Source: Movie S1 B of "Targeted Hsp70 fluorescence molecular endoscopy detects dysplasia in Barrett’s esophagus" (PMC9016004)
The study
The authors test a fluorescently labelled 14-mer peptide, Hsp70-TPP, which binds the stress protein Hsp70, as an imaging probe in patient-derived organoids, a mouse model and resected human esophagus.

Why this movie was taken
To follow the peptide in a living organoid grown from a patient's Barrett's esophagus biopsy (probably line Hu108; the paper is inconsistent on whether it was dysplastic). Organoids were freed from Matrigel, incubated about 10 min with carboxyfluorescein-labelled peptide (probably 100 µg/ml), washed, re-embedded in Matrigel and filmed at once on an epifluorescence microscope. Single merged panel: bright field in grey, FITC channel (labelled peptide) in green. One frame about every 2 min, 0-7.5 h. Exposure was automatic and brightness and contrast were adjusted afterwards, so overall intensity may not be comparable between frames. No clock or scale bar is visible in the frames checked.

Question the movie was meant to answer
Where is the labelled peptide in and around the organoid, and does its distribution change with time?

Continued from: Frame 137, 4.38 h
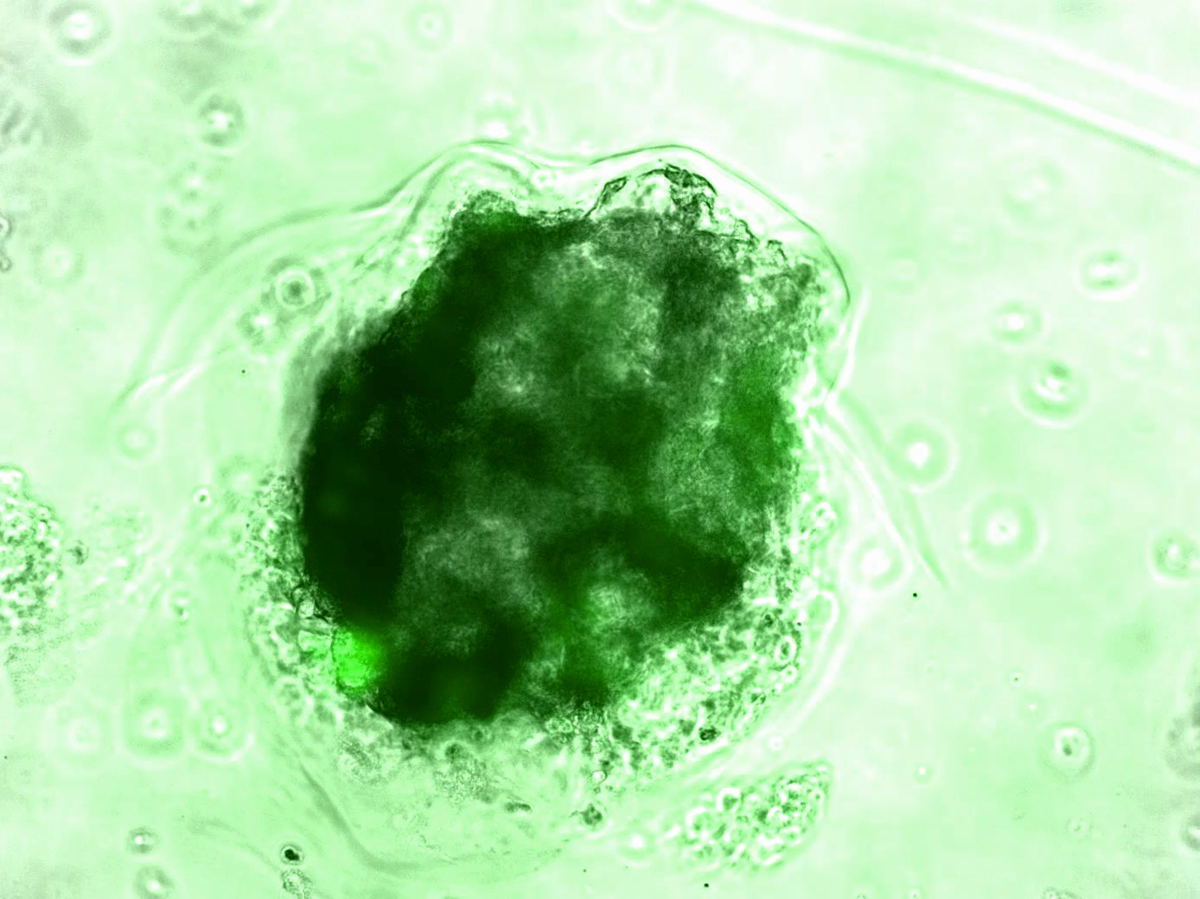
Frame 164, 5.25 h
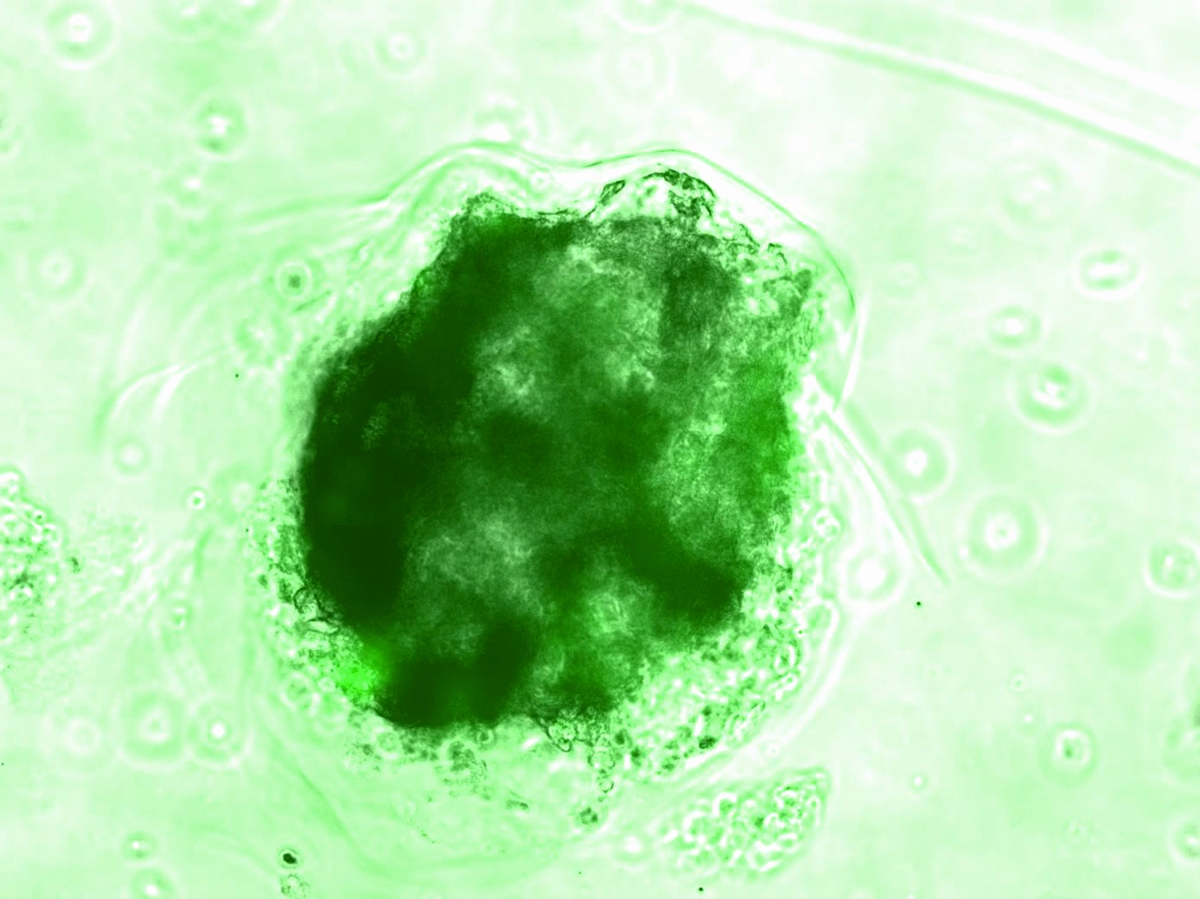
The organoid's most persistent peptide depot loses one of its parts while the rest keeps its label. Between about 4.65 and 4.85 h the rounded upper body of this cluster dims, and the part just below it grows brighter. In bright field the same upper body changes from smooth to speckled, and the dark line along its edge breaks up by about 5.2 h. Neighbouring cell outlines stay sharp, so a focus shift does not explain this. A labelled cell or mucus-filled pocket may be rupturing or collapsing and passing its contents on, although these frames cannot identify it.

Over the same 13 min the haze rises by roughly a quarter across the whole field. Released peptide could add to it, but the rise is almost equally strong in distant gel, so automatic exposure lengthening as a bright body faded is at least as likely. The remaining depot is as bright as before in the label channel; it looks washed out here because bright haze surrounds it.

The core stays darker than the gel around it, about two-thirds as bright, and the opposite flank is no brighter than the gel beyond. Their tint is therefore mostly haze, leaving inward penetration unproven. The core keeps its size, while the veil-like extension creeps outward and its edge splits into fine strands, which may be cellular or matrix.

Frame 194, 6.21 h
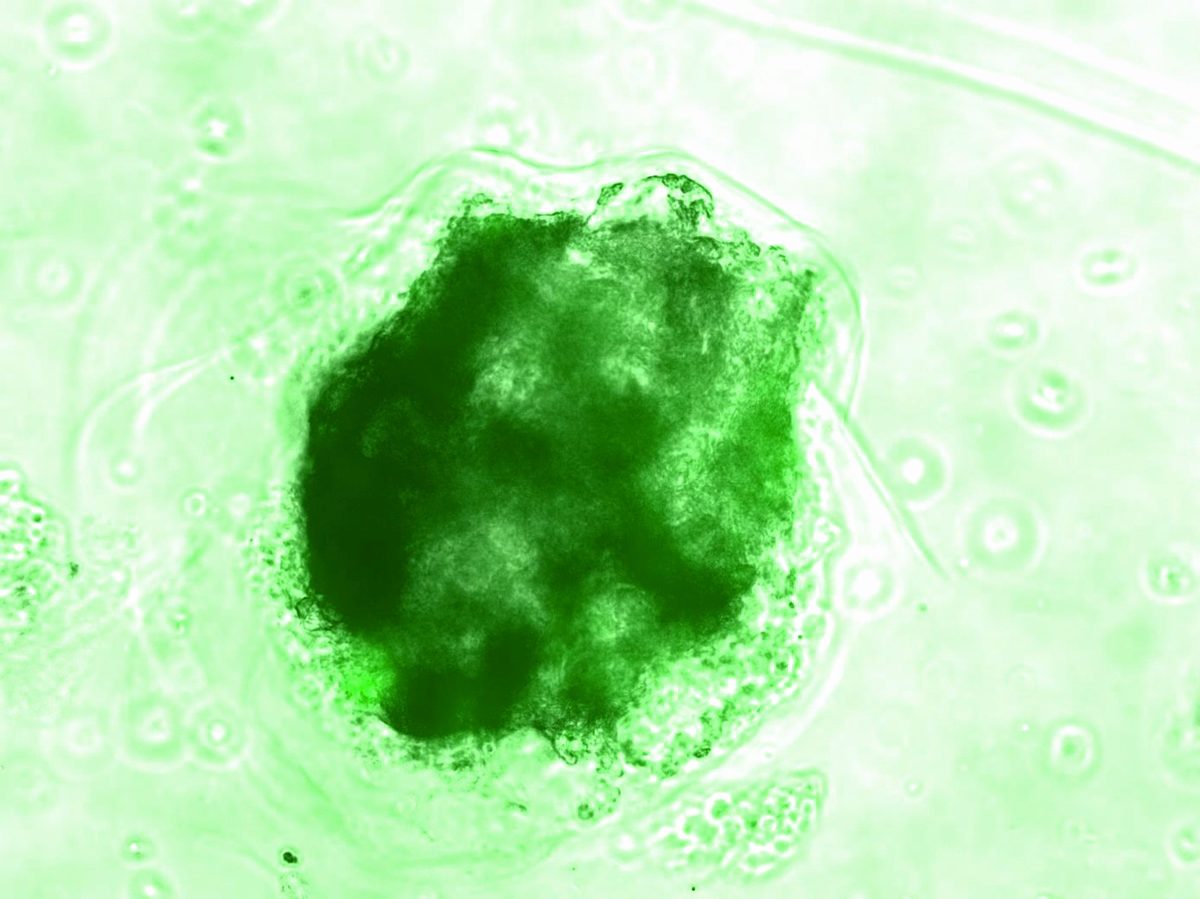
The organoid's remaining peptide depot is stable for this hour, keeping much the same peak brightness in the label channel while the haze around it slowly rises and lowers its contrast. It shifts slightly outward with the core's lower edge, so it rides with its tissue rather than spreading through it. The loss near 4.8 h thus looks like a single local event in one part of the cluster, followed by lasting retention in the rest, as expected if bodies holding peptide fail one by one. Steady leakage or bleaching would be a poorer fit, although automatic exposure could mask slow fading.

Label on the opposite flank looks stronger, but it stays dimmer than the gel just beyond it and holds only a few small patches. It is mostly haze seen through thin tissue. The core keeps its folds and gains no distinct labelled cells, leaving inward penetration unsupported.

The outer edge of the veil-like extension still creeps outward, by about 2% of the core's height, while the straight band on the opposite flank barely moves. Nearer the rim, the veil's upper arc begins to fall back and the round body beside it edges toward the core. Stretched matrix that is starting to recoil could do this; a cell sheet simply crawling outward fits less well.

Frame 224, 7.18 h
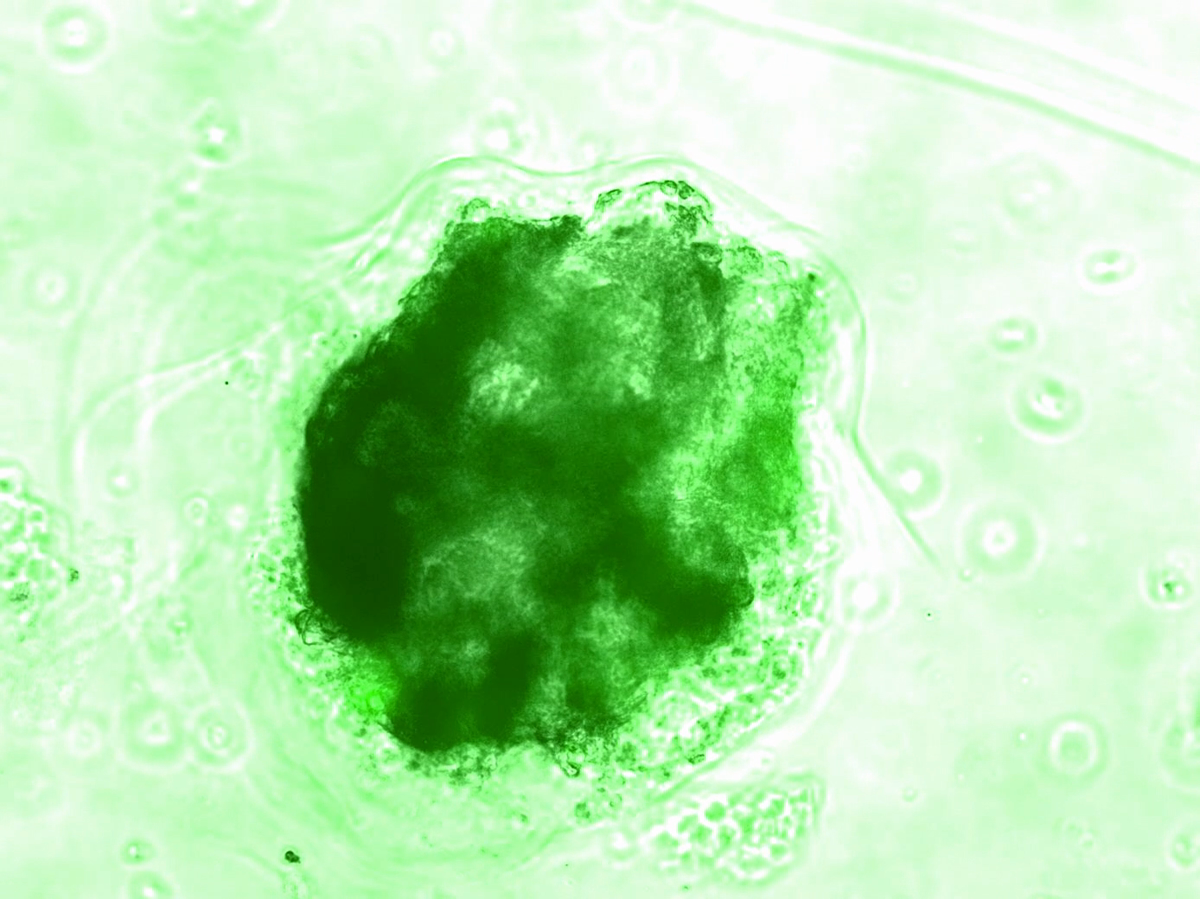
The organoid still holds its strongest peptide depot about seven hours after a brief exposure. In the label channel its peak is unchanged through this hour, although rising haze makes it look paler. The depot moves outward with the core's lower edge, which advances by about 3% of the core's height into the thinning rim, the upper edge following by less. The core is thus shifting and lengthening slightly rather than holding quite still. Label on the opposite flank remains no brighter than the gel beyond it, and the core gains no distinct labelled cells. Long-lived binding or trapping therefore fits better than progressive inward transport, but the depot's location alone cannot identify Hsp70 as the anchor.

The veil-like extension has almost stopped: its outer edge hardly advances, and the part near the rim, with the round body, draws back toward the core. On the opposite flank, the straight band now runs smoothly into the rim's outer boundary, supporting a mechanical link between them. The looped outlines beside the depot, visible since about 4.1 h, become darker and more compact and move with the rim. They could be blebbing or dying cells, but none is seen to detach.

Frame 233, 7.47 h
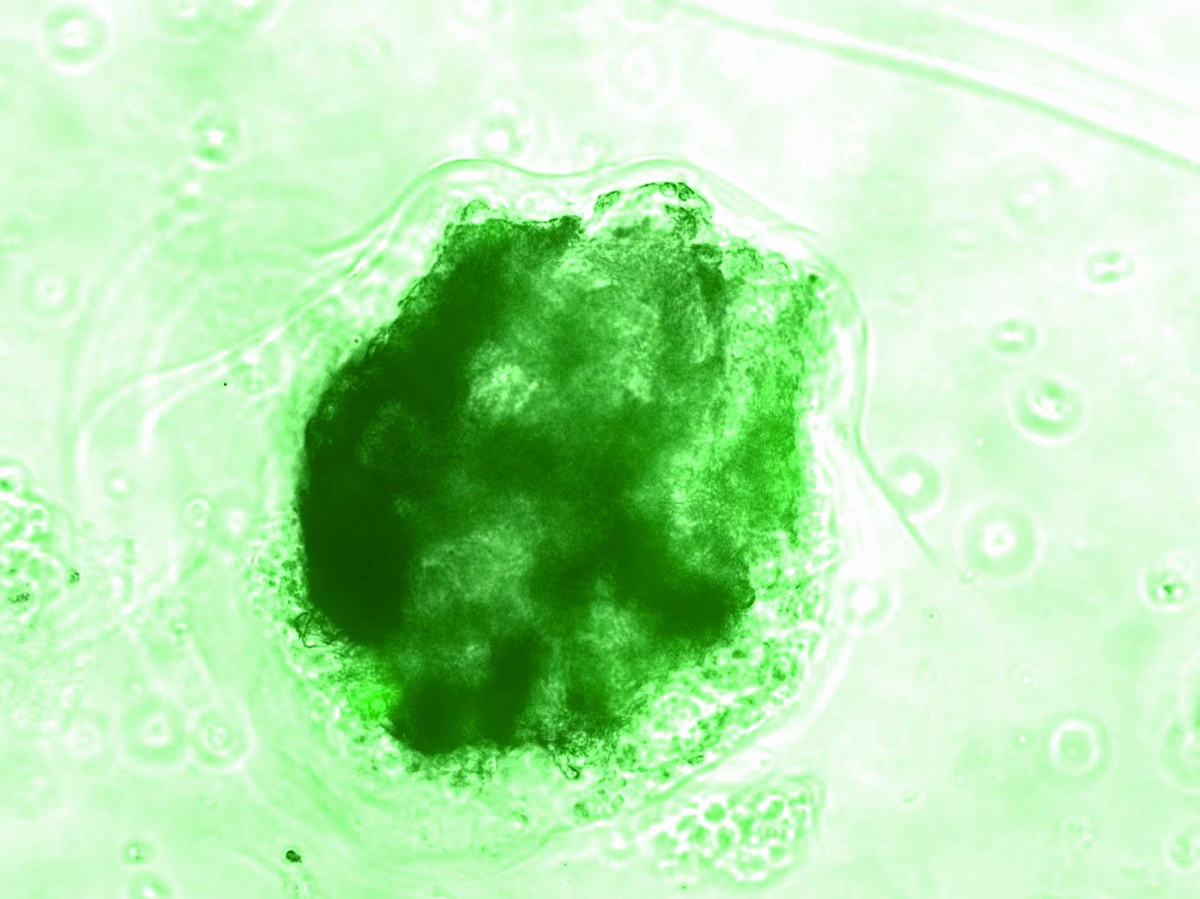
The organoid did not visibly change much over these 17 minutes, so peptide distribution and tissue shape are close to steady on this timescale. The strongest depot stays in the same lower-rim tissue, and its label is constant throughout; small differences in how pale it looks come from the bright-field image. Label on the opposite flank rises no more than the surrounding haze, without a new boundary or any movement inward, and the core's folds still hold no distinct labelled cells.

The veil-like extension and the straight band barely move, as expected now that spreading or matrix strain has slowed. The looped outlines at the rim persist without visibly detaching, so cell shedding remains unproven.

Patchy peptide therefore lasts to the end of the movie, consistent with durable binding or trapping. Whether Hsp70 holds it would need a control peptide, competition or Hsp70 staining.

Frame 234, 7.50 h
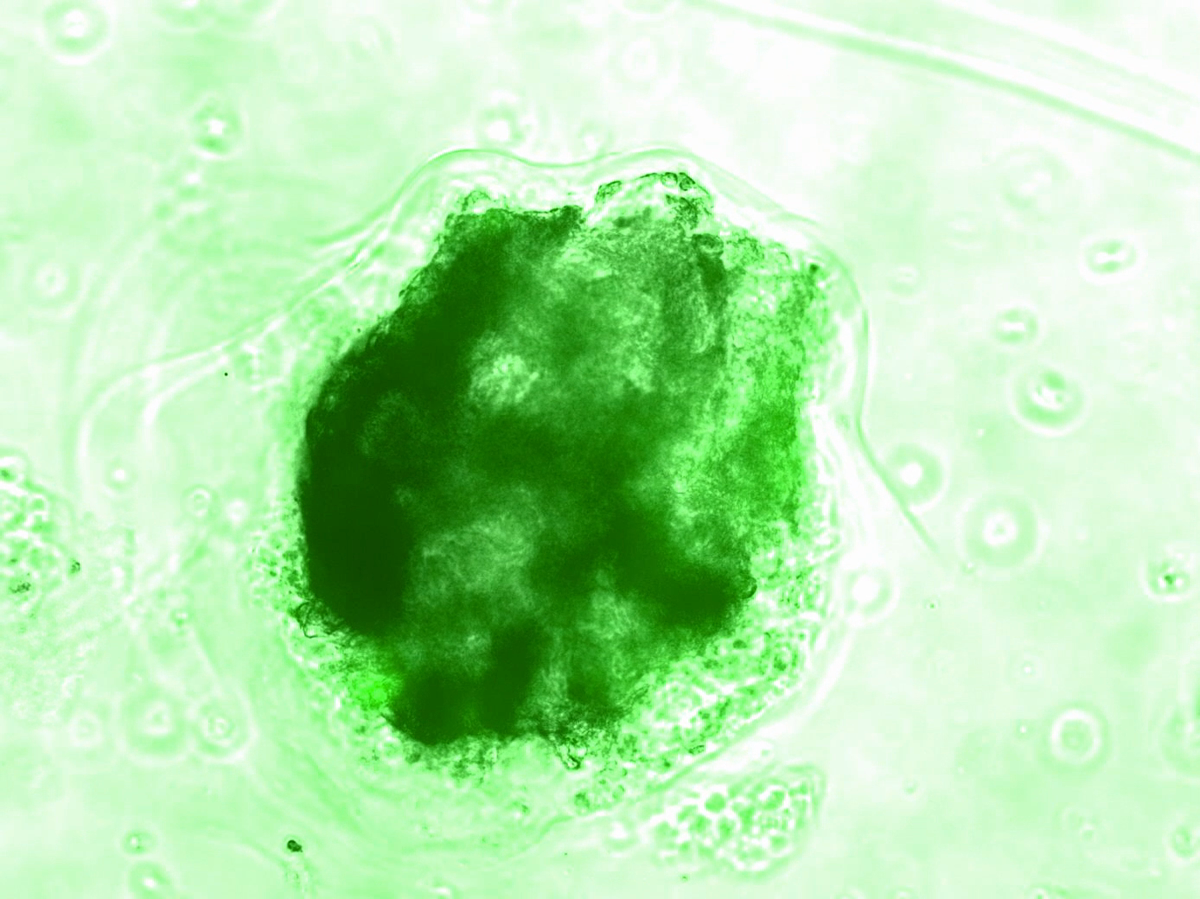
The organoid shows no convincing biological change in this last two-minute step. Core, rim, neighbouring cell fragments and free particles across the gel all shift together by about the same small amount. That points to movement of the sample or stage, since contraction or crawling would move the organoid relative to its surroundings. Once that shift is allowed for, the veil-like extension, the straight band and the looped outlines at the rim keep their relative positions, so neither further spreading nor shedding can be claimed here.

The strongest peptide depot travels with the same lower-rim tissue and stays similarly bright, while the opposite flank still shows little label beyond the haze. The core folds keep their pattern and gain no distinct labelled cells. The peptide therefore remains unevenly held near the organoid's edge, consistent with durable binding or trapping, while surface binding, uptake and the role of Hsp70 stay unresolved.

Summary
Barrett's epithelium builds a self-organised organoid whose cells can bind peptide, endocytose it, or trap it in mucus and dying material. After about 10 minutes' exposure, this organoid already held peptide in a broken ring of depots along the margin of its dense interior at 0 h, strongest near its lower edge. In the first 35 min its lower part moved quickly outward, carrying depots and nearby gel with it, and by 0.84 h the core had become much more opaque. By 2.41 h the rim had loosened, and tapering bands joined both flanks. One band broadened into a veil that crept outward until about 6.2 h, then stalled and partly drew back. The depot beside the strongest one faded in steps at 3.5–3.9 h; others blurred with a focus change at 4.1 h. Part of the strongest depot dimmed at 4.65–4.85 h as its bright-field texture turned speckled, while the rest kept its brightness to 7.50 h. Haze rose throughout after about 1 h, with a jump at 4.65–4.85 h; release, bleaching and automatic exposure could all contribute.

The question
The movie answers this partly. At 0 h the peptide is clearly patchy, in depots around the dense interior with little label in most rim cells. Its distribution changes mainly by local loss: several depots persist at 2.41 h, one clear depot remains at 4.35 h, and after about 4.8 h a smaller part of it persists to 7.50 h, still the brightest label in the field. The broad label on the opposite flank late in the movie is mostly haze. The core stays darker than the surrounding gel in the label channel, so its tint gives no evidence of progressive inward penetration, although dense tissue could hide some. Automatic exposure, focus shifts and blended depths prevent measurement of total loss, and surface binding, uptake and Hsp70 specificity remain unresolved.

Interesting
The organoid pushes outward or settles with its gel, fast at first (0–0.6 h) and then slowly, and a veil advances on one flank before stalling (2.41–7.18 h). Nearby gel moves away from the tissue, so contraction is unlikely to drive this. I am confident of the deformation, but not that the veil is cellular. Membrane and actin labels, matrix beads, a myosin inhibitor and cell-free gel would test this.

Depots fail locally while neighbours persist (3.5–3.9 and 4.65–4.85 h). Labelled dying cells or mucus pockets may be rupturing and releasing peptide. My confidence is moderate that the losses are local, and low about rupture. Fixed-exposure confocal stacks with death, mucus and Hsp70 markers, plus a control peptide, could test this.

A stalked, labelled bulb is visible beside a depot (to 2.41 h), and looped outlines are visible at the rim from about 4.1 h, when the focus changed. Stressed cells may be blebbing or dying, possibly exposing or releasing Hsp70. My confidence is low, since focus revealed the loops. Annexin V with a dye for leaky membranes, imaged in stacks with unlabelled and unilluminated controls, would test this.

